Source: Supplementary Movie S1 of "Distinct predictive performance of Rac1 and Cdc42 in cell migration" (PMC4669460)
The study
The authors film the activity of the Rho GTPases Rac1 or Cdc42 in single human HT-1080 fibrosarcoma cells with FRET biosensors, track the cell edge, and use statistics to relate local GTPase activity to changes in cell shape and to migration.

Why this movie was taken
It is the example recording for Cdc42. An HT-1080 cell expressing the biosensor Raichu-Cdc42 migrates spontaneously on a collagen-coated glass-bottomed dish in medium with 10% serum; no drug or other perturbation is described. Single panel, labelled Cdc42. Colour shows the FRET/CFP ratio, from blue (low Cdc42 activity) to red (high); brightness follows the fluorescence intensity of the biosensor. Inverted widefield microscope, 60x oil objective, one image per minute; the printed clock (hours:minutes:seconds) runs from 00:00:00 to 02:00:00. The file has 242 frames, about 121 of them distinct, so images appear to be repeated. Scale bar 10 µm.

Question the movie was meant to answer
How do Cdc42 activity and the cell edge change over space and time as the cell moves, and how, if at all, are the two related?

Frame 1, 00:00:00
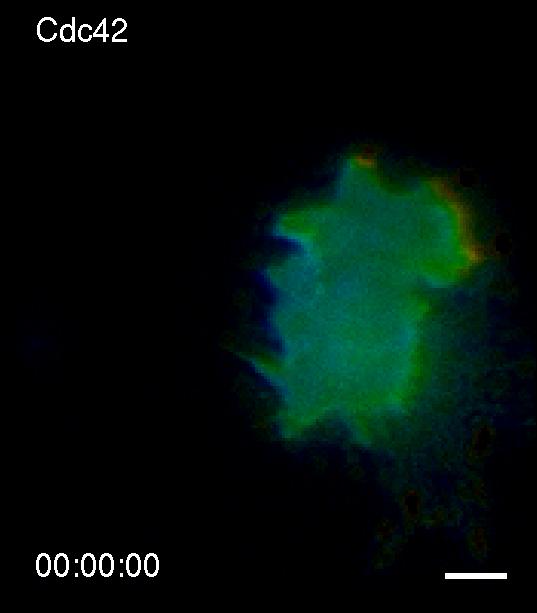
The HT-1080 fibrosarcoma cell crawls by pushing out its edge with actin polymerisation, gripping collagen through integrins and pulling in other margins with myosin. Cdc42 helps choose where the edge extends: GEFs load it with GTP, GAPs switch it off, and the active form acts through N-WASP-Arp2/3, formins and PAK to build actin and guide polarity. In Raichu-Cdc42, GTP loading lets the sensor's Cdc42 bind its PAK-derived domain, raising FRET, so the ratio reports the local GEF-GAP balance rather than the amount of Cdc42. The experiment asks whether activity and edge movement are linked, and which comes first.

At time zero the cell is spread and already asymmetric. Activity is moderate and fairly even across the body but highest along the rim of a broad, rounded lobe and at the tip of a nearby pointed protrusion, so the lobe is probably a lamellipodium. The opposite margin has low activity and is scalloped into concave arcs between points, with one thin spike, as expected of an edge under tension between adhesions. High and low rims on opposite sides could partly reflect channel misalignment, and one frame cannot show which edges are moving. Dim branched strands spread beyond the lower corner with no second cell body among them, so they are probably fibres and membrane this cell left on the collagen as it withdrew.

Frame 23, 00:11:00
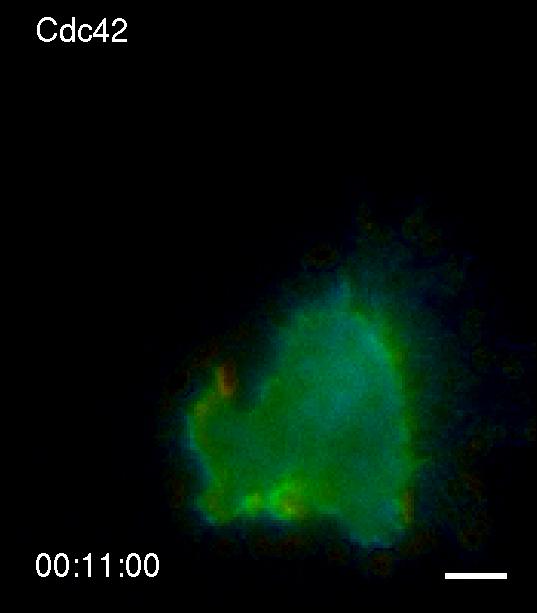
The cell has reversed its polarity: it abandons its first front and builds new ones at the opposite end. The original lobe holds its high-activity rim to about 3 minutes, loses it by 5, then largely collapses by 7. Fine strands beside the withdrawing edge look like retraction fibres, resembling those already lying beyond the lower corner. That end then narrows and is pulled in by over 10 µm, probably by myosin as adhesions release.

Meanwhile a small protrusion with raised Cdc42 activity grows near the old lower corner from about 2 minutes, before the old front fails. A second starts as a small point at 5 minutes and is a broad lobe by 7. Raised activity throughout that lobe is better evidence than its rims, where misalignment still matters. The bright, active fold behind the new edge may be a ruffle. Activity thus tracks the switch in direction, with loss perhaps slightly preceding collapse; whether it causes either movement remains open.

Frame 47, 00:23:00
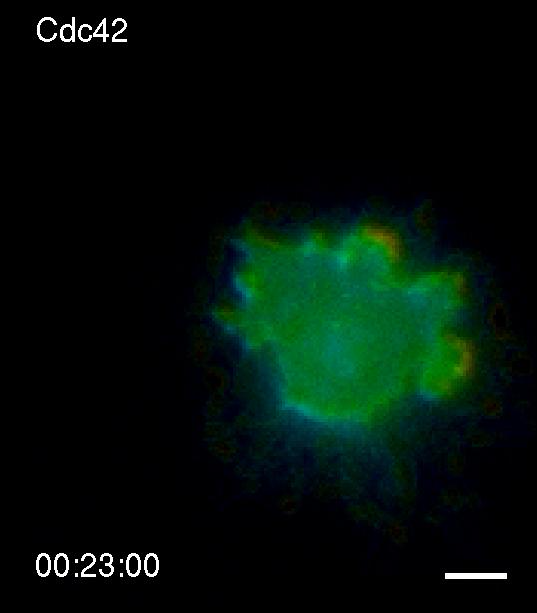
The cell reverses again: the lower lobes it had just built fail, and the withdrawn end becomes the front. Cdc42 activity at that end's margin, low at 11 minutes, rises as its withdrawal stops at 12 and shows as small buds by 13, before most of a roughly 12 µm advance to 20 minutes. The same margin goes from below to above body level, which a fixed channel offset cannot produce, although offset probably makes this rim and the band along the adjoining side look stronger than they are.

Meanwhile the active fold fades, and the side lobe drops in activity by 15 minutes and is absorbed by 17. The rear then pulls in about 12 µm between 19 and 23 minutes, probably as myosin tension breaks adhesions. Its rim is low in activity, and the faint strands left behind fit retraction fibres.

By 23 minutes the front has split into separate lobes, highest at a few tips. Local Cdc42-actin feedback competing between sites could explain this, but Rac1 is unseen. Activity comes up within about a minute of the edge turning outward, too close to order at one image per minute.

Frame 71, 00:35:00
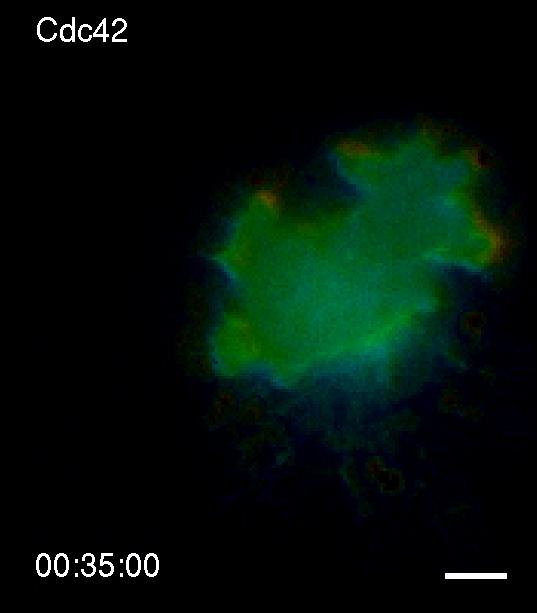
The cell narrows the contest among its lobes: one becomes the main front while its rivals fail. The upper lobe keeps an active rim through 27-29 minutes and then lengthens and fans out, gaining about 15 µm by 35, probably by Arp2/3-driven actin growth. Activity stays high only at its tips, and its interior falls back to body level, as expected if GAPs switch Cdc42 off away from the edge.

The lower side lobe is the informative exception. It is strongly active at 23-25 minutes, yet by 27 it has shrunk to a point, by 29 it is a taut, low-activity tail, and by 31 it has pulled in about 10 µm, probably as adhesions gave way. High Cdc42 activity is therefore not sufficient for lasting protrusion.

New buds appear at the opposite lower corner by 33 minutes, and one becomes a broadly active lobe by 35. High rims still mostly face one way, so offset may add to them, but this lobe faces the other way. Its activity and growth appear together, too close to order.

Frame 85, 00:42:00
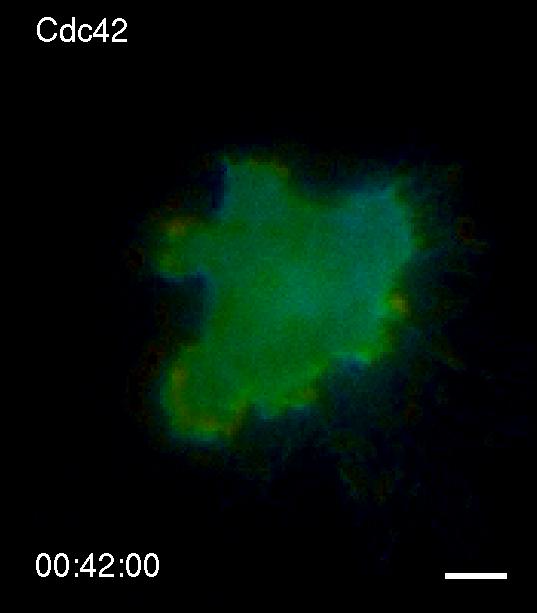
The cell reverses a third time: the upper lobe that had become its main front turns into the rear. Its interior falls below body level by 37-39 minutes while it is still nearly fully extended, and most of its upper rim fades. It then collapses by about 10 µm between 39 and 42, mostly in the last two minutes, leaving faint strands, probably retraction fibres. Its outermost side tip stays active until about 38-39, so local activity again does not protect an edge; loss across the lobe is the better predictor, and myosin pulling probably does the rest.

New fronts form on the opposite side. One lobe widens its active rim from 36 to 39 and advances about 5 µm, then fades. Another grows out by 42 with an active tip. The lower corner lobe breaks into small points at 37, then extends about 10 µm with a broad active rim. That rim faces opposite to most earlier ones and the lobe is active inside as well as at its edge, so its signal is not an offset effect. Cause remains untested.

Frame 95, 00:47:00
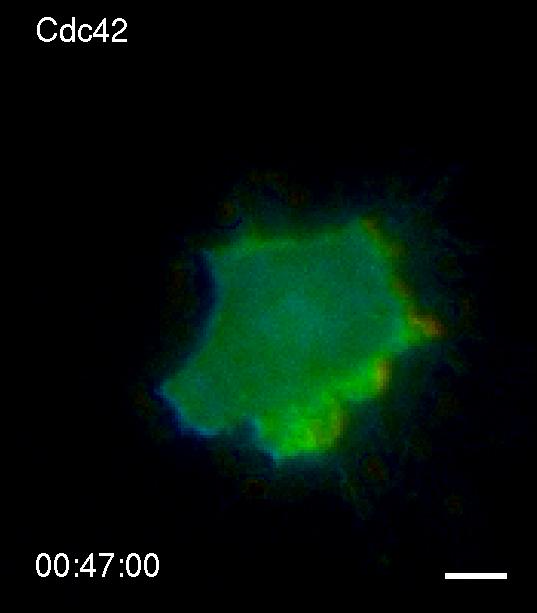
The cell turns again, shifting its front to the adjacent lower margin, so the lobes that looked like new fronts at 42 minutes did not last. Between 44 and 47 minutes, that margin builds two neighbouring active lobes. The larger starts as an active point at 44, is active inside by 45 and advances about 7 µm overall. Signal and growth rise together, too close to order. The sensor brightens there by about half while its ratio rises only modestly, so the membrane is probably ruffling or thickened. A nearby bud broadens to 45, then sharpens into an active spike.

The opposing lobes fail differently. The side lobe shrinks while its tip is still active at 43; the lower corner's rim fades by 45, yet the lobe stays largely extended. The low-activity upper lobe shortens slowly by about 5 µm, then withdraws another 5 µm between 46 and 47, suggesting sudden adhesion release under myosin tension.

High and low rims again face opposite ways, so offset remains possible; activity inside the lobes is safer evidence.

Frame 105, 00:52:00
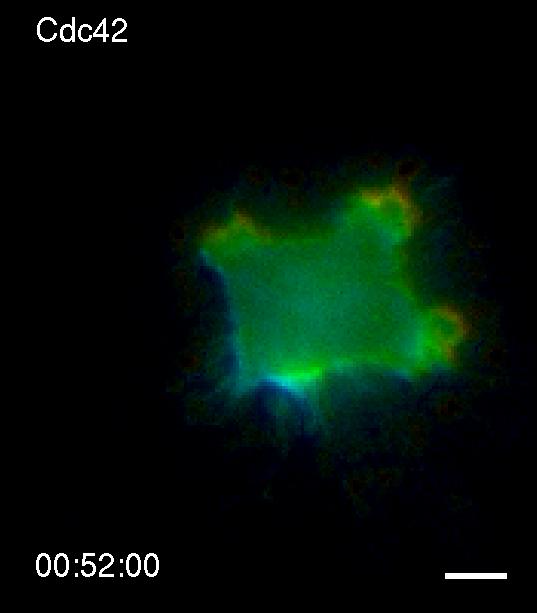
The cell abandons the lower front it had just built and extends three separate corners on the sides away from it, so that front was also short-lived. The larger lower lobe loses activity along its outer edge by 49-50 minutes while still extended, then draws in about 5 µm from 49 to 51. Loss before the fast phase of withdrawal fits falling Cdc42 support for actin followed by myosin pulling and adhesion release. The strands left behind are probably retraction fibres. The bright band at the collapsed edge has only an intermediate ratio, so it probably marks folded membrane rather than strong activation. The low-activity lower corner lobe had already started withdrawing by 49.

The earlier active spike broadens into a rounded lobe, active inside as well as at its rim. An upper corner extends about 6 µm with an active tip, and the other upper corner shows a small active spot at 50, just as its edge starts outward, before most of a lobe forms by 52. Activity and growth there begin within a minute of each other, too close to order. All three corners face the side where rims tend to read high, so offset probably exaggerates them, but the raised ratio inside the lobes is not explained that way.

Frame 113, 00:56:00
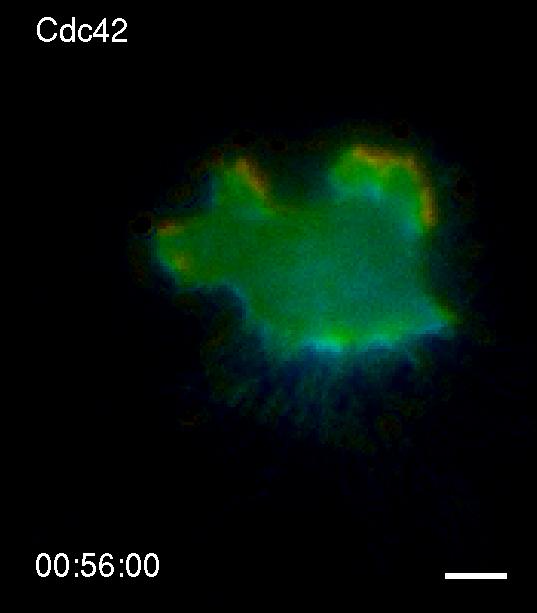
The cell takes on a polarised shape, turning its upper side into a front of several lobes and its lower side into a retracting rear. The upper corner that had just formed splits: its active margin resolves into two spots by 53 minutes, then each spot sits on a separate protrusion by 54. This fits local Cdc42-actin feedback dividing into two sites. The outer one shoots out as an active spike, broadens into a lobe raised in activity inside at 55, then mostly quietens by 56 while still extended. Its sister lengthens, and the opposite upper lobe widens and advances about 6 µm with a persistent active rim.

The rounded side lobe fails, shrinking to a low-activity point by 56 although its tip was still active at 54, again showing that local activity does not secure an edge. The low-activity rear rounds off and pulls in about 7 µm, probably by myosin, leaving radiating strands that look like retraction fibres. Rims still mostly face one way, so offset may exaggerate them; the spike lobe's interior signal is safer evidence.

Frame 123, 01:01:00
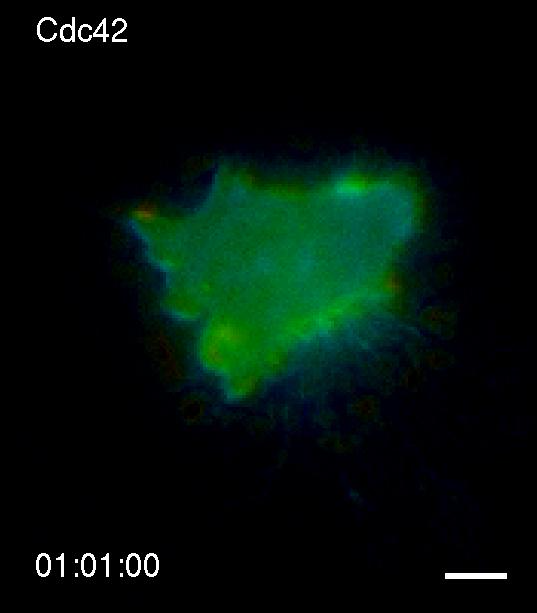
The cell starts to turn again, opening a new front at the junction of its side and rear margins as its upper lobes quieten. The new lobe begins as a bump at 57 minutes, extends by 58 and is a broad, moderately active lobe roughly 7 µm beyond the old edge by 61. Strong patches appear at its flanks only at 59, so growth could look as if it comes first. However, this margin faces the side where rims read low, and once that bias is allowed for its interior rises from below body level at 55-56 to above it at 57, together with the bump. The order is therefore unresolved. The patches at 59 face both ways and reach inside the lobe, so they are probably real activation.

Above, the large lobe keeps its active rim to 58, fades from 59 and flattens by about 3 µm by 61; its smaller neighbour dims and shortens. The side lobe narrows to a point with an active tip. The opposite rear corner snaps in about 7 µm between 56 and 57, probably by adhesion release under myosin tension, while the strands left along the rear fit retraction fibres.

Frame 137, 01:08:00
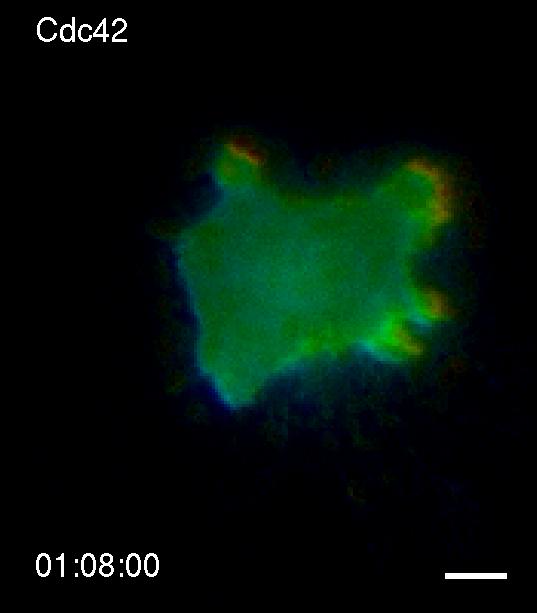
The cell turns away from the front it had just opened and extends lobes at its other corners. The newer lower lobe gains an active outer rim at 62 minutes, concentrates it at the tip by 63-64, then loses it by 67 and narrows to a low-activity point that is still extended. The side point loses its active tip by 62 and withdraws about 7 µm by 68, probably under myosin tension.

At the rear corner that had snapped in, a small active spot strengthens by 62, as withdrawal stops and before most of an 8 µm advance into the field of retraction fibres; it then resolves into two protrusions. The upper corners behave alike: one shows a spot by 63 and a lobe by 67, while the other, quiet after shrinking, regains activity by 65 as it starts outward and is a broad lobe by 67.

At all three corners activity first rises within about a minute of the edge turning outward, so it marks new protrusions from their start without a clear lead. These corners face the side where rims read high, so the early spots may be exaggerated; the lower lobe's transient rim faces the other way. Causation remains untested.

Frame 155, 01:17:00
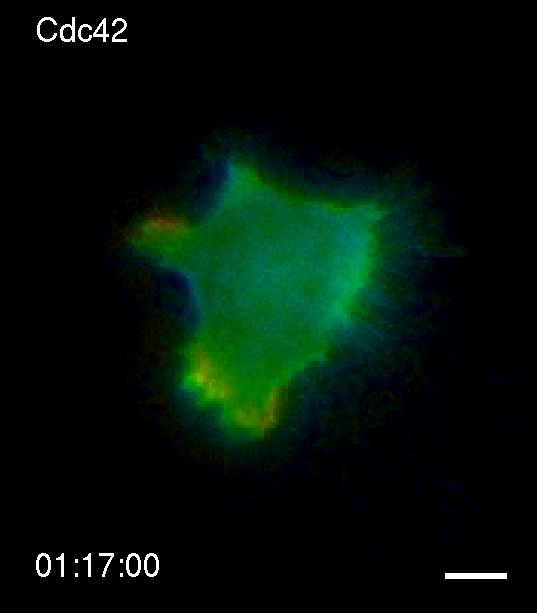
The cell reverses its polarity again, giving up its upper lobes and building fronts on the opposite sides. The paired rear-corner protrusions fail first, collapsing by 71 minutes into a bright fold although their tips were active at 68, so activity again does not secure an edge. Both upper lobes broaden behind active rims to 71-72 minutes. Most of the larger one's rim is lost by 74 and its interior falls below body level by 75, when it has narrowed by about a third but its tip is still extended. The tip then withdraws about 8 µm by 77, and the other upper lobe shrinks to a point. Myosin tension and adhesion release are the likely cause; the radiating strands fit retraction fibres.

The side corner forms a small active spike at 74 that widens into a lobe by 77, with activity present from the start of growth. The lower corner regrows about 10 µm from 72, and its activity climbs alongside, reaching strong patches by 77. Its modest early ratio may partly reflect offset, because this margin faces the side where rims read low. The later patches flank opposite sides of the lobe and reach inside it, which channel offset alone would not produce.

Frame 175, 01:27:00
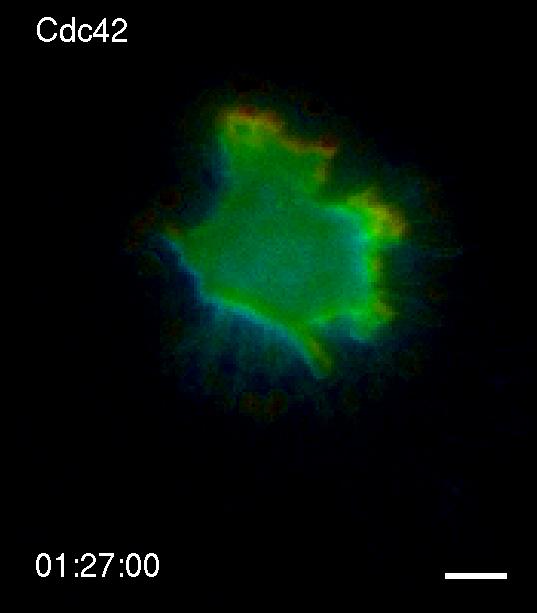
The cell reverses its polarity again, turning the lower front into its rear and rebuilding fronts where the upper lobes had withdrawn. The lower lobe is active throughout at 78 minutes, so any reinforcement by Cdc42 is brief. Its outer edge drops in activity by 80 and its interior by 82, as slow withdrawal begins but before most of a total of about 15 µm. Myosin tension and adhesion release probably drive this, leaving strands that fit retraction fibres and one narrow tail. The side lobe fans out to 80, falls below body level by 83 while still extended, then shrinks to a point.

The former rear margin, still drawing in at 78-80 minutes, shows small active spots at 80, as it turns outward, then advances about 7 µm as a serrated front. It faces the side where rims read high, so those first spots do not establish that activity leads. At the upper point, spike and active tip appear together by 82, then broaden into a lobe by 85. High rims largely face one way, so offset may exaggerate this polarity; the raised ratio within the lobes is safer evidence.

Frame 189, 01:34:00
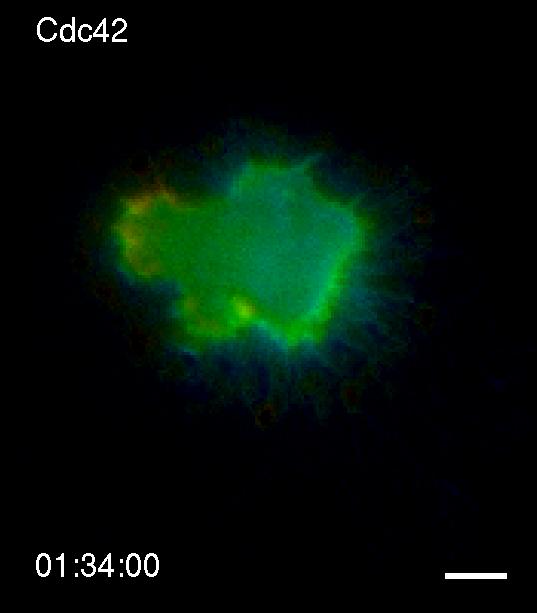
The cell turns again, rebuilding a front from the side point that had just shrunk, while the upper lobe and serrated front fail. The point gains a small, strongly active tip at 88-90 minutes, as it begins to lengthen and before most of its widening. By 94 it is a lobe about 7 µm further out, with raised activity in its interior as well as its rim, so offset is unlikely to explain it. On the adjoining lower margin a bump near body level appears at 88, and clear active patches are seen by 93 as it broadens. That margin faces the side where rims read low, so its delay may be partly an offset effect; activity inside it climbs alongside the growth.

The serrated front quietens by 90-91 and draws in about 5 µm, leaving strands that fit retraction fibres. Its bright margin has an intermediate ratio, probably marking folded membrane. The upper lobe's interior drops by 91 while still largely extended, then withdraws about 7 µm, probably under myosin tension. Small ring-like structures visible in the body at 89-91 may be dorsal ruffles or macropinosomes. Activity repeatedly marks where edges move out.

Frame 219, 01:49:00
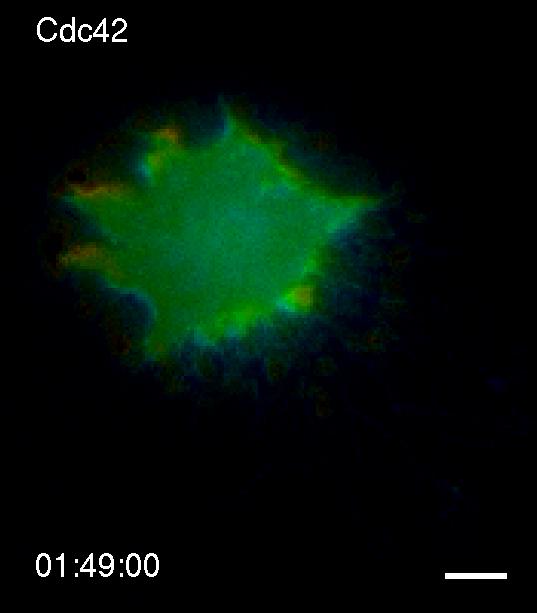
The cell turns twice: it swings its front from the side lobe to the upper margin, then turns back toward that side. The side lobe flattens and its rim falls to low activity by 99 minutes. Meanwhile an active upper spike, present at 96, lengthens by roughly 8 µm to 99. Beside it, small active spots at 99 and 100 grow into two larger protrusions, and by 104 these form a broad, forked front with an active rim.

The lower margin also advances to 99-101 with active corners, but quietens by 104 while still extended, then draws in up to 10 µm by 109. Retraction fibres, and probably myosin tension, fit this. The upper front's rim fades between 106 and 109 as it shrinks to points, while two active protrusions extend about 7 µm from the side, where only faint spots showed at 106.

To 106, high and low rims face opposite ways, so offset probably exaggerates them. The side protrusions face the usually low side and are active inside, so theirs is safer evidence. The new active spot on the withdrawn lower edge abuts a low one; it may be a fold or moving membrane rather than a new front.

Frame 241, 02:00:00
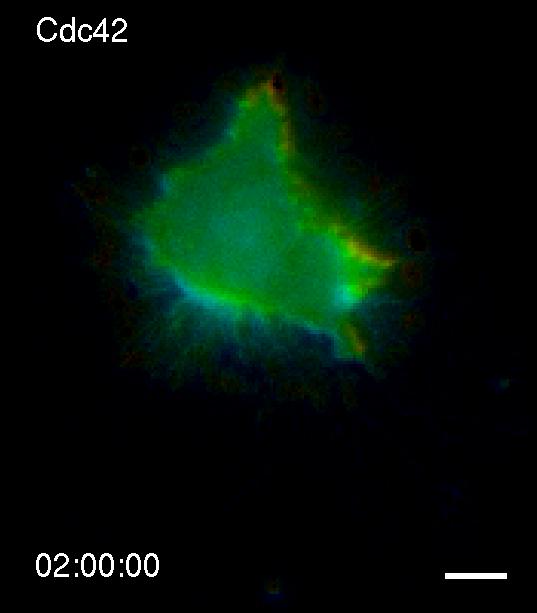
The cell completes one more reversal, dropping its side fronts and polarising the opposite way. The last point of the earlier upper front snaps in by about 6 µm between 109 and 110, leaving a faint strand. The upper-side lobe and the lower corner are active throughout at 111-112 minutes, so channel offset cannot explain their signal. By 114 the lobe has lost activity and is shrinking, too close to order, whereas the lower corner's rim drops while still extended, before that side pulls in by over 10 µm. Radiating strands fit retraction fibres; the bright rear band lacks a matching rise in ratio, so it is probably folded membrane gathered under myosin tension.

Two new fronts form opposite. A faint spot at the upper corner at 111-112 strengthens by 114 as the corner starts an extension of over 10 µm. The lower-edge spot persists as an active corner, advances about 3 µm by 114 and roughly 10 µm by 120, so it was probably an early front rather than a fold.

Over two hours, Cdc42 activity rises and falls with edge speed, on average peaking about half a minute after it, less than the imaging interval. Rims facing one side read high throughout, probably from channel offset, but the association holds on edges of every orientation. Activity neither secures an edge nor, without perturbation, proves causation.

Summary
The HT-1080 cell moves by letting several protrusions compete. Active Cdc42 can recruit actin builders such as N-WASP-Arp2/3 and formins at an edge, while adhesions hold lobes out and myosin probably pulls failing ones in. In this movie no front lasts. The starting lobe collapses by 7 minutes, and a front at the opposite end fails as the withdrawn end re-advances at 13-20. One upper lobe dominates by 35, then becomes the rear by 42. The lower margin leads briefly at 44-47, and upper lobes with active rims face a retracting rear at 56. Further turns follow: a lower front at 77-78, upper fronts by 87, a side front by 94, and an upper front by 104. That front fades, and side protrusions at 109 are dropped by 120, when an active upper corner and an active side front face a withdrawn lower rear. Despite these reversals, the cell body ends roughly 20 µm from its start, along a wandering path many times longer.

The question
Partly answered. Cdc42 activity is raised where edges advance and falls where they withdraw. Rims facing one side read high and the opposite ones low in every half hour, and edge orientation alone accounts for about half the variation in rim ratio. The companion Rac1 movie lacks this pattern, so it is probably channel offset. After allowing for it, local activity and edge speed still correlate at about 0.7, on edges of every orientation. Activity does not lead: on average it peaks about half a minute after edge speed, which one image per minute barely resolves. Sites where spots seem to come first (50-52, 80-87, 111-120) face the high side, and those where growth seems to come first (57-61, 88-93) face the low side, so the apparent differences in order are not safe evidence. Earlier work with Cdc42 sensors in HT-1080 cells also found edge movement preceding activity, by several minutes (PMC2573959). Active tips also retract (23-31, 68-71), so activity does not secure an edge. One unperturbed cell cannot show causation.

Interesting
First, when an edge turns from advance to retreat, activity is still near its peak a minute before, drops through body level about a minute after withdrawal begins, and is lowest near the fastest withdrawal two or three minutes later. Some lobes, as at 37-42, fall below body level while almost fully extended and then collapse. Local GAP activity might withdraw actin support before myosin pulls, or activity might simply follow slowing growth. I am fairly sure of the sequence, unsure of the mechanism. Optogenetically holding Cdc42 on in one lobe, with myosin and adhesions imaged, would test whether collapse is delayed.

Second, new fronts often form where the cell had recently withdrawn, including among its retraction fibres (62-68, 80-87). This looks like a preference for leftover adhesions, but about three quarters of the ground bordering the cell had been covered in the previous half hour, and about three quarters of its advance was onto such ground. Reuse at this level is what chance predicts. Cutting the fibres by laser, in cells that cross fresh ground more often, would test for a real effect.

Third, withdrawn rears carry a band about one and a half times as bright as the body without a matching rise in ratio (51, 87, 120), probably folded membrane that could supply the next protrusion. I am moderately sure of folding, and the reservoir role is a guess. A membrane dye, volume imaging and a tension probe would test it.

